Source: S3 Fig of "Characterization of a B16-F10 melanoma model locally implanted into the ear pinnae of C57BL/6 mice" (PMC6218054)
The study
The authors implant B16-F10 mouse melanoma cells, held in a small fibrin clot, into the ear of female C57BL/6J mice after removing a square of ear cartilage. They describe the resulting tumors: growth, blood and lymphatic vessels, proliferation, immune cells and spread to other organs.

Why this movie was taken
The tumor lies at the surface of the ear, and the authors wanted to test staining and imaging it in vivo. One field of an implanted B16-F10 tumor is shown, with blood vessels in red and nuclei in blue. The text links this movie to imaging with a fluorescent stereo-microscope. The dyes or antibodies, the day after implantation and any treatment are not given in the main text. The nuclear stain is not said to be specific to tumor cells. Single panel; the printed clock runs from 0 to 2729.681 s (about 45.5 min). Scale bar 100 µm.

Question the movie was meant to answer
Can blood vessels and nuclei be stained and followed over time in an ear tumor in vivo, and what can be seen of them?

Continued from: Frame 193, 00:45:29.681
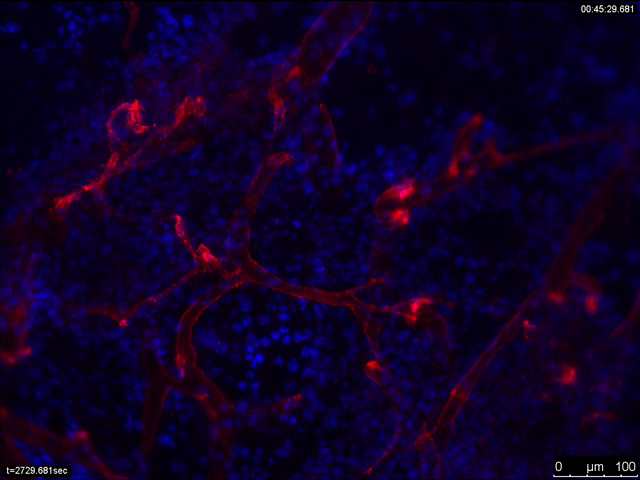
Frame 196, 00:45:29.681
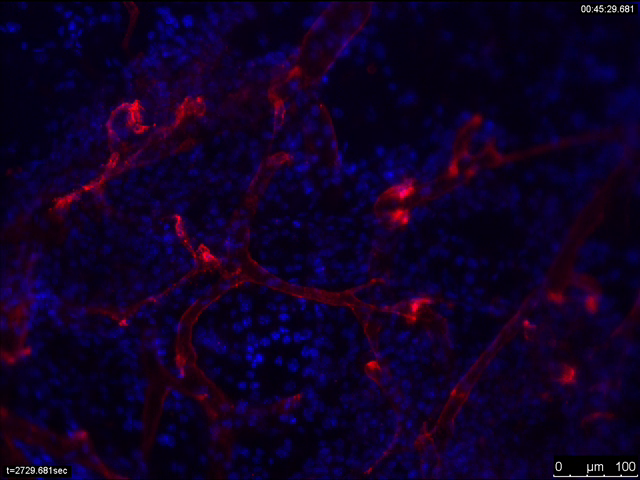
The tumor has no time to change here: the clock stays at 2729.681 s, so vessels and nuclei are shown again at one time point, and the slight softening and re-sharpening comes from video encoding.

The held view does allow a check on how the nuclear dye may have reached the cells. The strongly stained cluster lies in the space enclosed by the central and curved vessels, mostly about 40–75 µm from the nearest visible wall, while many nuclei beside those walls stain weakly. Dye leaking from blood would probably favour cells next to the vessels, so entry from the exposed tumor surface, a shallower position or leaky membranes in dying cells seems more likely. In other solid tumors, hypoxic cells lie roughly 70–100 µm from working vessels (PMC3509559), so this distance alone need not make the cells severely hypoxic. Vessels above or below focus, and the unknown perfusion, keep this tentative.

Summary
Endothelial tubes thread through densely packed cells, probably mostly melanoma, and would supply oxygen if perfused. Their label follows paired walls, with granules at some ends, so it is probably bound or internalized rather than free in plasma. The movie holds three recordings in order: 0–19:41, 0–45:53 and 0–45:29, with unknown gaps, the first probably short. Within each, vessels show no resolvable sprouting or retraction. Focus swings and shared shifts, including one of about 10 µm before the third recording, explain most differences. Vessel label dims by roughly a fifth overall along with the background, and nuclear stain falls less, as bleaching, illumination or encoding could cause.

The slow change is in staining of cells that stay in place. Nuclear stain fades gradually in some of the brightest nuclei and rises in some dim ones, through the first and second recordings and across the second reset, then levels off. The body beside the forked branch loses about a third relative to other nuclei but is still visible in the third run. One stained body beside the long oblique vessel also changes shape.

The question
Yes for staining and for tracing vessels; partly for cells. The same junctions, loop, ragged ends and side branches are recognizable in all three runs, and most nuclei can be matched in place within a few µm. Wall shape, branching, blunt ends and crowded nuclei can all be seen. Single-cell stain intensity is less reliable, because it changes independently of position and widefield focus mixes depths. The roughly five-minute steps cannot show blood flow, and bound label cannot test leakage. Nuclei cannot be assigned to tumor, stromal or immune cells, and the tissue being alive rests on the stated in vivo setting.

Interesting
First, nuclear stain redistributes. Where nuclear and vessel stain overlap, the nuclear patch loses about 40% relative to other nuclei, nearly half of that in the first recording, while the adjacent nucleus gains about a third; a faint nucleus in the cell-poor area gains about three quarters. Uniform bleaching cannot brighten neighbours. Dying cells releasing dye while others take it up is my best guess; depth changes could contribute. I am confident of the change, unsure of its cause. A viability dye, caspase reporter and depth stacks at fixed exposure could test this.

Second, a compact stained body beside the long oblique vessel becomes smaller and gains an arm reaching about 10 µm from its centre, clear by 35:27 of the second run, then a continuous stained rim in the third. The small loop and other vessel ends change less. A perivascular phagocyte or damaged endothelium rearranging label could explain it, but slow tilt is not excluded; confidence is moderate in the change, low in the cell type. Macrophage and pericyte markers with a flowing tracer would help.

Third, a small loop stays joined through refocusing, and thin strands link wider segments. These could reflect intussusception, sprout fusion or regression. I am moderately confident in the loop, less in the strands. Confocal stacks with collagen IV, endothelial label and tracer, repeated over days, would tell.

